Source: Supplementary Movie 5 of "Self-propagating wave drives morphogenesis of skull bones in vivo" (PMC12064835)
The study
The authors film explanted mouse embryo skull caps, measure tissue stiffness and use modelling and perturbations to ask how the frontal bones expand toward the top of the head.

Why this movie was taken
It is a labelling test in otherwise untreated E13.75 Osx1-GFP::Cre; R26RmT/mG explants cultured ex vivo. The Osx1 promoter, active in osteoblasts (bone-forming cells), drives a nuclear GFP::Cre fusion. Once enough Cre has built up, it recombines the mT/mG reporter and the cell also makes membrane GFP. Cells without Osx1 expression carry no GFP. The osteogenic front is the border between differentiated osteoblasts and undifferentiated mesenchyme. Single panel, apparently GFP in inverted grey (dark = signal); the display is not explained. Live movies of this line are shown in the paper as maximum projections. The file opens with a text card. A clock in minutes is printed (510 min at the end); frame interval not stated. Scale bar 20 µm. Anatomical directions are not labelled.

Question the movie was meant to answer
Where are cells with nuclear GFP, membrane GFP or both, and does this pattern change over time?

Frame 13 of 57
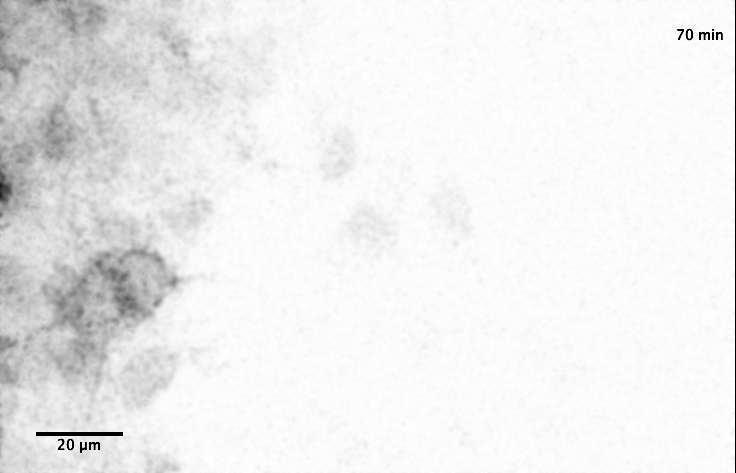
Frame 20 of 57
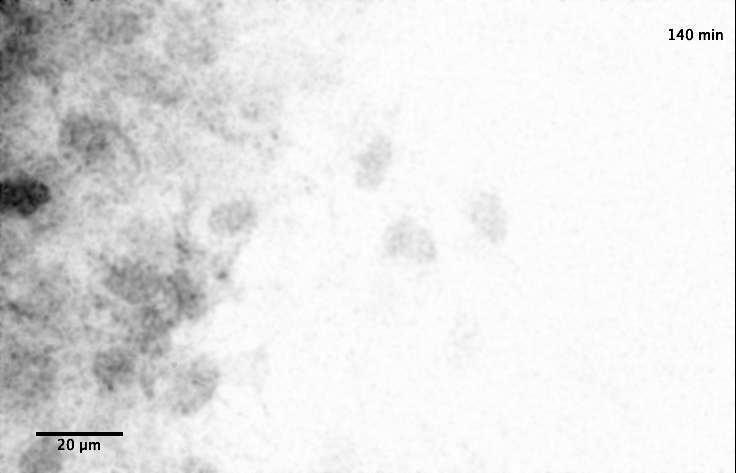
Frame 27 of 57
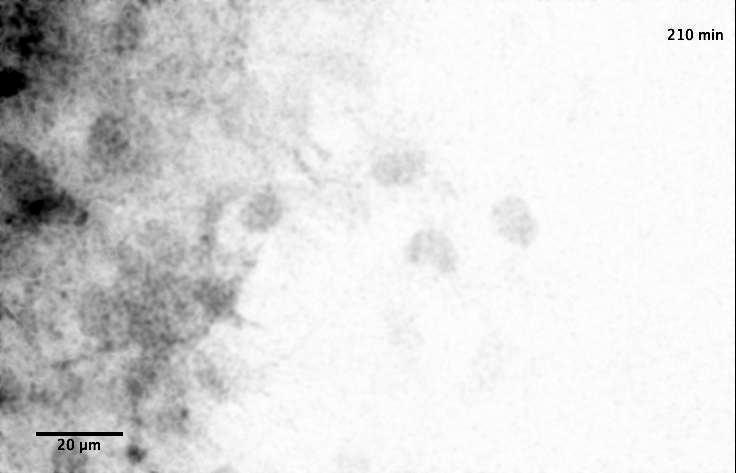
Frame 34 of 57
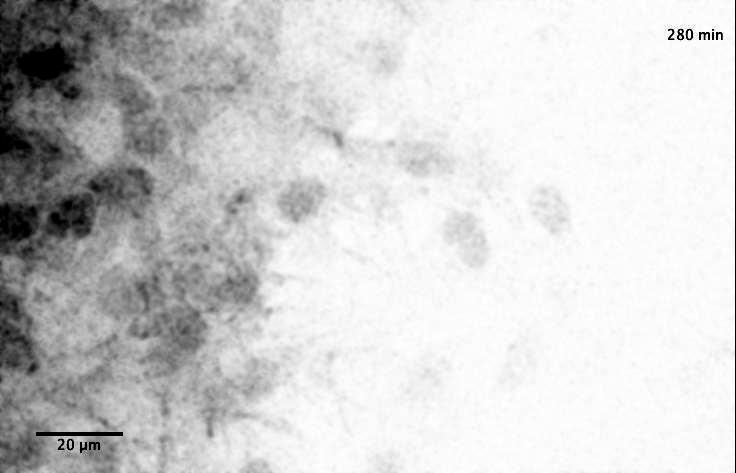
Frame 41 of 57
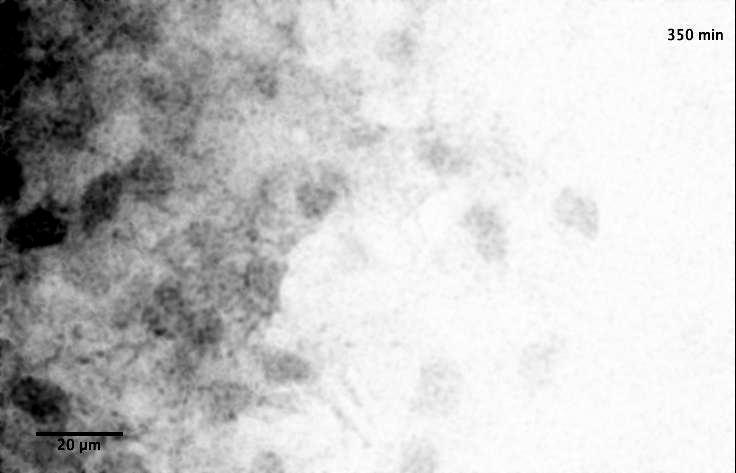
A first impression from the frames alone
A nucleus at the margin may go from nuclear-dominant label to lying inside the membrane-labelled sheet. Seen: this nucleus is faint at 40-70 min. At about 120-220 min it lies partly in a pale pocket, with a curved membrane-labelled arm on its bone side and little label between. By about 270-350 min the pocket has filled and the nucleus is among the stronger ones at the margin. Inference: this may be the best candidate in the movie for the missing step, either a recent Osx1-expressing cell gaining membrane GFP in place, or the sheet's processes enclosing it. The earlier notes treated it simply as a margin osteoblast and looked for the switch only in the three leaders. Established: membrane GFP should follow GFP::Cre after recombination. Neighbour spreading and general brightening are real alternatives.

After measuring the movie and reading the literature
Edge cell's pale pocket fills; switch not shown
Beside one nucleus at the edge of a growing mouse skull bone a pale pocket really does fill in over a few hours, more than its surroundings brighten, but a single projected image cannot tell whether that cell gained its own membrane label or its neighbours covered the gap.

In this mouse line an Osx1-expressing cell first has a green nucleus and, once Cre has acted, a green membrane too. The first reader asked whether one nucleus at the bone edge was caught between these steps. The deciding tests, single z-planes and the Tomato channel, are not in the file, so the cause stays open.

What is seen concerns one nucleus in one movie. At 120-220 min it lies beside a pale pocket with a labelled arm on the bone side, and the pocket later fills. The filling is more than general brightening: between about 60 and 360 min the pocket rises 3.8-fold, the nucleus 2.8-fold and the neighbouring sheet about 2-fold. This speaks against my first, simpler reading.

Two parts of the description need correction. The nucleus was not faint by comparison: at 50-70 min it had 0.83-0.85 of the sheet's brightness and was well above the nuclei ahead. And the pocket was never empty: it stood 10-19 grey levels above background early on, against 0.6-5.6 in front.

The pocket-to-nucleus ratio was 0.21-0.40 in 29 of 29 frames up to 330 min, above 0.40 in 11 of 11 frames at 340-440 min, and 0.29-0.37 in the last 7. The late rise holds in 27 of 27 measurement settings and the fall in 26 of 27. A lasting gain of the cell's own membrane might be expected to persist; however, the nucleus moved forward then, so the place sampled also changed, and its identity is less certain at frames 43-51.

Could the cell have been dual-labelled already? Its bone-side signal exceeds that of 3 of 3 leaders at matched nuclear brightness. In Movie 3, without a membrane reporter, 4 of 22, 6 of 23 and 10 of 23 front nuclei reach 0.30, so such signal is not specific, although typical values there are lower. A membrane rim found in a rounded control cell is not clear around this nucleus.

I favour neighbouring cells and processes covering a gap at the advancing margin (about 55%, inferred). Label already present (25%) and gain in place (15%) both remain possible.

The source paper draws the nuclear-then-membrane order and shows both classes of cell in Fig. 2E-G; the passages and Figs. S3-S4 I read do not follow a cell through it. Limited searches found no live record of the switch at a bone front. The scene is therefore real, its expected biology is in the paper, and the proposed missing step is not shown.

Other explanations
A. The cell gains its own membrane GFP during the movie: about 15%. For: pocket rises 3.8-fold against 2.8 (nucleus) and 2.0-2.1 (sheets); excess in 11 of 11 frames at 340-440 min. Against: excess not kept; no clear outline. The radial profile finds the rim of a visibly rounded cell in frame 13 (73 rising to 84). Around this nucleus it shows only a weak bump in 1 of 9 frames (frame 41: 50 to 55 at 5-8 µm), absent from the front half. A flat cell need not show a rim in projection, so this is weak evidence.
B. The cell already had weak membrane GFP and brightened: about 25%. For: at matched nuclear brightness its bone-side signal is 11.8 (6 frames), above 3 of 3 leaders (6.9, 3.9, 3.8; 13, 14 and 7 frames). Against: in nuclear-only Movie 3, ratios of 0.21 or more occur in 12 of 22, 14 of 23 and 17 of 23 front nuclei, and 0.30 or more in 4, 6 and 10. That control is incomplete: medians are only 0.22-0.25, below most of this nucleus's values, and few reach 0.45 (0, 3, 5).
C. Haze or out-of-focus light alone: about 4%. The late excess is larger than sheet growth predicts.
D. Tracking swap, drift or splice: about 1% for the whole, higher for the late fall-back because of frames 43-51.

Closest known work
Nearest: PMC12064835 (source; passages and Fig. 2 opened). Same: line, stage and expected order, nuclear GFP then membrane GFP. Different: populations and time points, no single-cell switch. Left as new: only a possible single example, unproven. PMC3893188 (passages opened): Osx1-GFP::Cre with mT/mG in two-month-old fixed tissue; cell types targeted, no live timing. PMC3468579 (passages opened): mTmG cassette in human stem cells; GFP detected within 24 h of Cre lentivirus, populations distinct by 48 h; sampled daily and includes viral delivery, so it does not settle a switch over hours. Seven searches over six call groups of titles and abstracts found no live recording of the switch at a bone front; this is a limited search.

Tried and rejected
Automatic tracking from coarse seeds left the nucleus in several frames; replaced by seeds read from enlarged frames. A ring 4-14 px from the mask mixed in arm and processes. My first reading, that the pocket mostly brightened with its surroundings, was withdrawn: it outgrows both sheet references. My claim that Movie 3 gives similar ratios was narrowed: it overlaps the lower values mainly, and a check pooled repeated nuclei over five frames; a check counts single frames. The fixed-box test of whether the fill stays behind is inconclusive, since the nucleus crossed the box and another appears nearby. The outline test is weak.

